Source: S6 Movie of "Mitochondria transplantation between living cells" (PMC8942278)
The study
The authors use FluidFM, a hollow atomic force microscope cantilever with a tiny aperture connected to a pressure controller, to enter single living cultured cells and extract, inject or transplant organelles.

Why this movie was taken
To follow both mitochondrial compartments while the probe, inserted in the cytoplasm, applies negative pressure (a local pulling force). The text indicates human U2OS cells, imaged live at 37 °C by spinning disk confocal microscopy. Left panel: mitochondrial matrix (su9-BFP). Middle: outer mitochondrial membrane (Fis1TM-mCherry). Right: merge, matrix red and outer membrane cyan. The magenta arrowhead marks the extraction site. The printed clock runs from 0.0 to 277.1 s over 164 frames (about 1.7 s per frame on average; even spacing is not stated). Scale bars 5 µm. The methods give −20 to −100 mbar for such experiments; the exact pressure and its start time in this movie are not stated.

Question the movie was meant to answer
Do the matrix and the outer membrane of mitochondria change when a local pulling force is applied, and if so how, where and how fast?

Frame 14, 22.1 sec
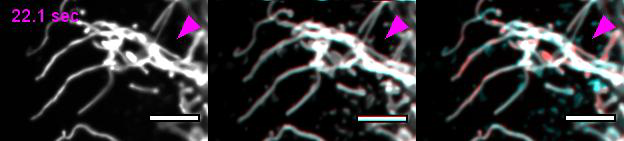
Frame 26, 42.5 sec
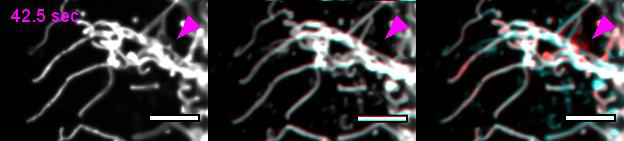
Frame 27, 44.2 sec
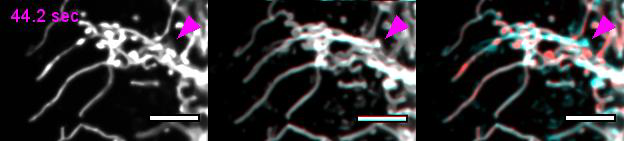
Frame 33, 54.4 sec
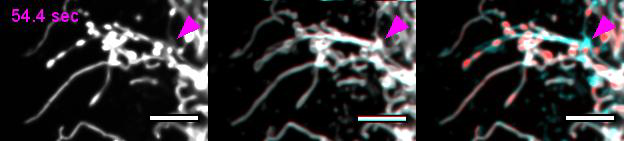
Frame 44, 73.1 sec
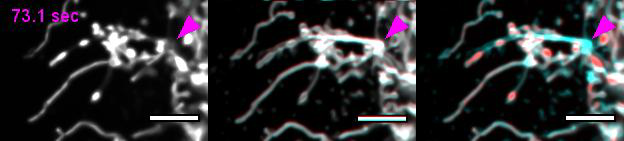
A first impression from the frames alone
Matrix beading appears out to about 10 µm within a single frame interval, before much tip retraction. Seen: at 42.5 s the distant tubule is smooth. At 44.2 s its matrix is interrupted and its outer segment thickened, while the tip has moved only about 0.4 µm. Inference: the trigger crossed about 10 µm in 1.7 to 3.4 s, a lower bound of roughly 3 to 6 µm/s. That fits membrane tension propagating along the tube and is hard to explain by bulk sliding. Whether the beads formed as a travelling front or all at once is unresolved, and the two predict different mechanisms.

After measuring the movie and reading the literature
Mitochondrion beads quickly, far from a pull
When a probe sucks on a bundle of mitochondria, the inner contents of one of three attached long tubules, 9-15 micrometres from the marked site, gather into beads within one 1.7-second frame step, before its tip has moved much; the source paper already reports this rapid spread along connected tubules.

Untested first: membrane tension, the connection between tubules and the pressure timing were not measured here, so the cause is inferred.

The observation holds for one of three long tubules attached to the pulled bundle. Its matrix is smooth at 42.5 s and broken into segments at 44.2 s. Variation along the tubule rises from 0.20 to 0.46 in that step, while the tip moves 0.2 um; most retraction follows over the next seven frames. The outer membrane profile is unchanged in that frame, though sequential exposure may explain part of the lag. The tubule lies 9-15 um from the arrowhead on the movie's scale.

Most simple artefacts fail: no frame repeats, and uninvolved structures shift by at most about 0.09 um. However, a free rod and nearby debris change more than usual in this step, so one or two lost frames cannot be excluded.

The reading is partly supported. The rod is dragged 0.4 um without beading, which speaks against bulk flow as the cause. But two of three attached tubules do not bead with the first: one follows at about f31, the other after about 50 s. Attachment alone is not enough.

The speed and the form of spread stay open. At 42.5 s the change is clear only 2-4 um from the arrowhead; at 44.2 s it is clear to at least 12 um. That fits a front or a ramping pull. In S5, one tubule at 0.32 s per frame, some near windows lag farther ones, which speaks against a tidy front, yet windows beyond 6 um start one frame later, which speaks for one. Small changes one or two frames earlier mean loading began before visible beading, so the roughly 14 um/s I can derive is conditional, as is the reader's 3-6 um/s. In S7 beading takes several seconds. S8 shows cell-wide beading after membrane rupture, a different case.

The authors already report this from this movie: propagation over tens of micrometres in milliseconds to seconds, matrix changing while the outer membrane stays intact, and raised tension as the cause (S5 Fig). S6 Fig B shows beading without a calcium rise. Left over is only the onset measurement, from one tubule each in S6 and S5. Absolute distance needs care: the figure's scale bar, clock and probe box disagree with the movie's.

Verdict: real, and already reported and explained by the authors; front versus simultaneous onset is not settled.

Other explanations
1. Outward-travelling pearling front, a variant of the same load idea (about 15%). For: S6 f26 change clear only at 2-4 um, then f27 to at least 12 um; S5 far windows start one frame after near ones. Against: local order in S5 is not monotonic, though beads drift through windows.
2. Drag by cytosolic flow or bulk sliding (about 10%). For: the free rod moves 0.4 um and the lower-right region 0.2 um. Against: the rod does not bead; tubule 1 beads with 0.2 um tip travel.
3. Calcium or rupture (about 5%). For: S8 shows rupture gives beading, and in S6 Fig A calcium rises in the affected mitochondrion before beading. Against: in S6 Fig A a control mitochondrion also has the rise without beading; S6 Fig B shows beading without a rise. No calcium sensor in this movie.
4. Lost frames or display artefact (about 5%). For: rod and debris decorrelate; figure and movie clocks differ. Against: distant mitochondria change by an ordinary step.

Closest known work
Nearest: PMC8942278 (source, opened at passages and figures): same claim from this same movie; what is left is only the frame-by-frame onset measurement.
PMC10998583 (opened at passages): optogenetic tensile force decouples OMM and inner membrane and pulls matrix-free tubules; no propagation of pearling in the passages read.
PMC5472732 (opened at passages): spontaneous inner-compartment constriction with little OMM constriction; no external pull.
PMC13627768 (opened at passages): review of pearling as a tension/bending instability; its reference list includes Goldstein 1996 on front propagation and its text cites Landoni 2026 (neither opened).
PMC11580022 (opened at passages): plasma-membrane tension spreads fast or not depending on cell type.
PMC5679753 (abstract only): mechanical force triggers mitochondrial fission.

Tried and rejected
Box-based bead contrast: boxes for tubules 1 and 2 overlap, and the upper-left box includes the tubule 1 tip; not used. Its bottom-mitochondrion box varies (CV 0.36-0.53 before onset, f20-26), so it is not used as a smooth control. Puncta decorrelation as a hidden clock: low at f27, but the pull also moves debris; inconclusive. Front-speed fit in S5 and S7: windows not monotonic and bead drift confounds; no fit. S7 frame differences: no clear onset peak. Literature searches found no published front speed in mitochondria, in open-access titles and abstracts only. My earlier statements that f26 disturbance reached 8 um, that S5 gives a 14-28 um/s bound and that S5 shows no ordered front were too strong and are withdrawn or narrowed.

